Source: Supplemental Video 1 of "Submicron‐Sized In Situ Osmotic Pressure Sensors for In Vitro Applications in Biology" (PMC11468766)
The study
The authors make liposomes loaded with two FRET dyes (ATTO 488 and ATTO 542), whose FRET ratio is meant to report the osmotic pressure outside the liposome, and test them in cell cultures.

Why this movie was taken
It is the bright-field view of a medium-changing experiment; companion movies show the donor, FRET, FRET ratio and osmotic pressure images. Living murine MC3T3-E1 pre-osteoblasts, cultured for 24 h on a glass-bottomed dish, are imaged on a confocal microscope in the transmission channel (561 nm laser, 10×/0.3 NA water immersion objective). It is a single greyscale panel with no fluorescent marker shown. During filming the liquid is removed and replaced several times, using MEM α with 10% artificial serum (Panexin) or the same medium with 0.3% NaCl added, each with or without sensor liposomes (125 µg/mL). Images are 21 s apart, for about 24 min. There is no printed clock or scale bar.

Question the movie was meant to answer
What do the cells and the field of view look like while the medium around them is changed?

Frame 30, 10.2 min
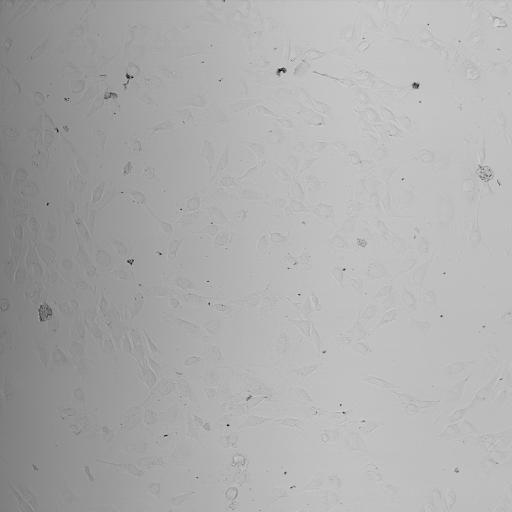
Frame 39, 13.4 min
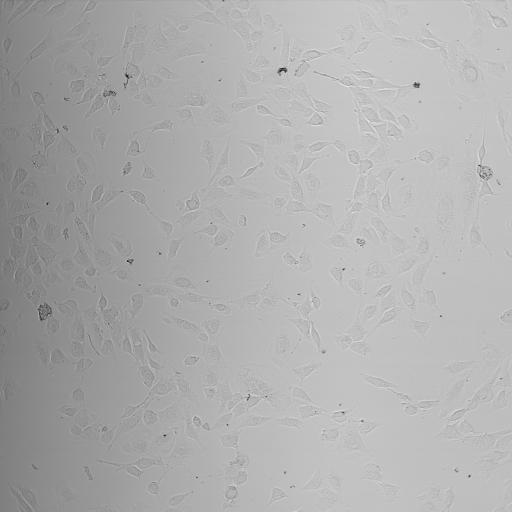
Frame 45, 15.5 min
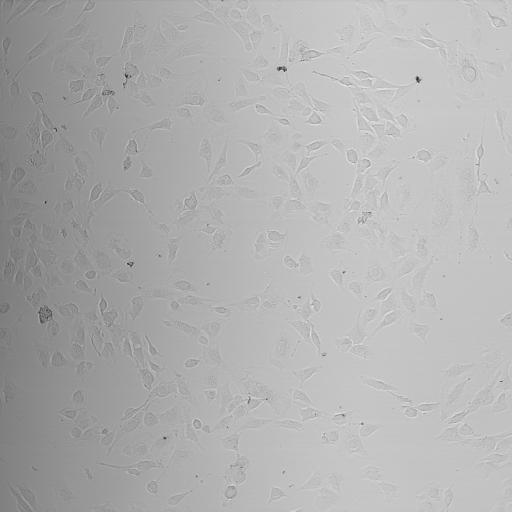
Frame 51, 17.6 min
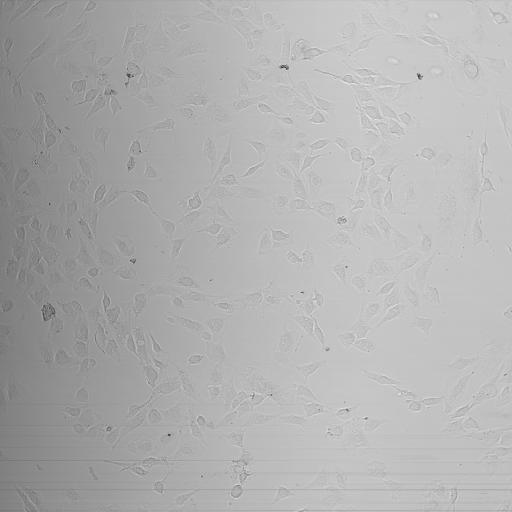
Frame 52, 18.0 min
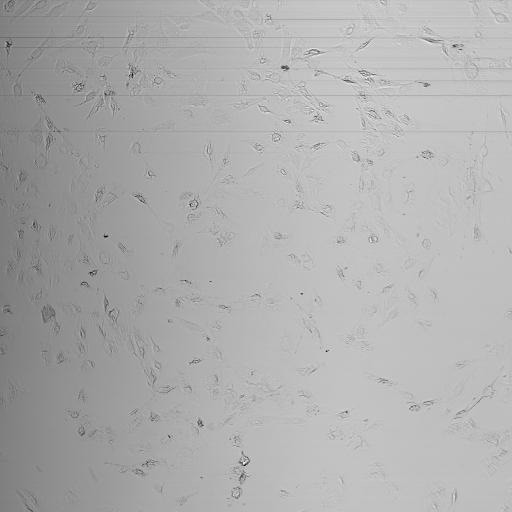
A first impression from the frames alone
Cells become rounder than at the start when salt is withdrawn and do not visibly slim for about eight minutes. Seen: bodies that were narrow and pointed at 0.0-9.2 min are oval or blunt from 9.9 min and stay so to 17.6 min, through liquid removal and after contrast recovers. A simple return to the original medium should restore the original shape. Inference: ions gained during the salt exposure could cause an overshoot, or the sensor medium could be more dilute than intended, for example from the liposome buffer. Partial loss of actomyosin tension, or a direct liposome effect, would also round the bodies. The lack of visible slimming suggests that regulatory volume decrease is weak, slow or hidden in height.

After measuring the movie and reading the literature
Bone cells widen in sensor-laden normal medium
When salty medium was replaced by nominally normal medium carrying liposome sensors, 55 of 77 measured pre-bone cells in one dish became wider than at the start, slimmed only partly over about five minutes, and most narrowed when salt returned; swelling in a liquid more dilute than the starting one is the likeliest reading, but the liquids were never measured.

The causal tests are missing: nobody measured the liquids on the day, and there is no exchange without liposomes or without prior salt. What follows separates what was seen from what is inferred, in one field of one dish.

Seen: when nominally normal medium with sensors replaced salty medium, 65 of 78 measured cell bodies widened within a frame or two, by about 2 px on bodies about 10 px wide. At frames 41-43, 55 of 77 were still wider than at the start, 20 were narrower. When sensors plus salt arrived, 64 of 76 narrowed; 47 of 76 did both. Between frames before sensors the same measure finds no clear change (40 of 78 and 34 of 78 wider). Formerly pointed cells acquire blunt, crisp outlines.

Focus matters. Contrast collapsed at frame 29 and recovered along with sensor fluorescence in the liquid. At matched or better sharpness, 59 of 77 cells are still wider. One comparison fails: against frames 14-16, also just after a fluid addition, only 49 of 78 are wider late in phase 5 (p=0.17). The sustained widening is therefore modest, and the first-minute peak is partly suspect.

The claim of no slimming is not upheld: 55 of 78 narrowed between frames 31-33 and 41-43, with slight re-widening later.

Inferred: swelling in a liquid more dilute than the starting one fits best. Adding liquid earlier changed width little, and the same liposomes were present when cells narrowed. Sensor-excluding shadows became shallower in 68 of 80 cells in phase 7. The sensor signal rises 1.34-fold between the two sensor media, against 1.10-fold in Fig S19. But that signal is uncalibrated, the first-contact strips do not show the excess, and the last medium could be the stronger-than-labelled one. The recipe dilutes the medium by only about 1%, so the liposome buffer cannot explain it as described.

The biological rival, solute gain during salt followed by overshoot, predicts earlier narrowing. None was detected (43 of 78 narrower, p=0.52), although the method may miss a small change: final salt width is not significantly below start either (46 of 77, p=0.11).

The passages and figures of this experiment do not describe shape; Fig S17 prints two frames without comment. Swelling of adherent cells in diluted medium is known. What is new is only this unremarked instance.

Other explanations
1. Solute gain in 5 min of salt (regulatory volume increase), then overshoot; about 20%. For: right order of media; equal widths before and during salt fit full compensation. Against: no narrowing in the first salt step (43 of 78 narrower, p=0.52), while the method finds narrowing in phase 7 (64 of 76). Caveat: that phase-7 narrowing starts from swollen cells; relative to the start it is not significant either (46 of 77, p=0.11), so the method may be blind to a small shrinkage or to loss of height. Does not explain the sensor step.

2. First salt medium poorly delivered through mixing with residual liquid; a modifier only, since it cannot make phase 5 wider than phase 1.

3. Focus or refraction; about 12% for the whole effect. For: contrast and bulk sensor fluorescence recover together (FRET 39 to 67), and the frames 14-16 comparison fails (p=0.17). Against: 59 of 77 wider at matched or better sharpness (frames 36-38) and crisp new outlines. Gaussian blur is only a stand-in for real defocus.

4. Direct liposome effect; about 5%. Against: same dose present when 64 of 76 narrow. Not excluded if salt overrides it.

5. Loss of actomyosin tension, temperature or disturbance; about 8%. Against: reversal by salt, little change at the first addition. Tension and temperature not measured.

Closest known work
- PMC8649806 (opened, passages), nearest: adherent cells swell in diluted medium, transiently unless regulatory volume decrease is blocked, and shrink in added sucrose. Same physical response; differs in cells, confocal volume and known shocks, no salt pre-exposure.
- PMC5590898 (opened, passages): mesenchymal stem cells returned from hypertonic to isotonic solution show hysteresis, with positive excursions limited. Same order of media; suspended cells, stronger shocks, and the deviation is opposite to an overshoot.
- PMC8533553 (opened, passages): kidney and mesothelial cells, 380 to 280 mOsm/kg switch for water permeability, and volume decrease in about 10 s after solute entry. Similar step; other cells.
- PMC10850064 (opened, searched words gave no match) and PMC10622550 (not opened): methods only.
- PMC11468766 (source, opened): sensor response only.
Left as new: only the instance, MC3T3-E1 widening in one sensor-medium run that the paper does not mention. No MC3T3-E1 match in checks.

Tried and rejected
- Whole-field contrast as a volume readout, and its recovery as evidence of volume decrease: moves with focus, fluid additions and bulk sensor intensity.
- First width script: no output.
- Aspect ratio: length capped at 28 px, uninformative, so "rounder" rests on width and on visual outlines.
- Pressure from colour-map hue: direction only (phase 5 yellow-orange, phase 7 red).
- Background-subtracted FRET ratio: depends on background.
- Frames 14-16 as a conservative baseline: widening not significant (p=0.17).
- Shadow deepening through phases 5-6: 43 of 80, no clear trend. Donor shadows in phase 7 turn slightly bright (1.01-1.02), so shadow depth is not pure dye exclusion.

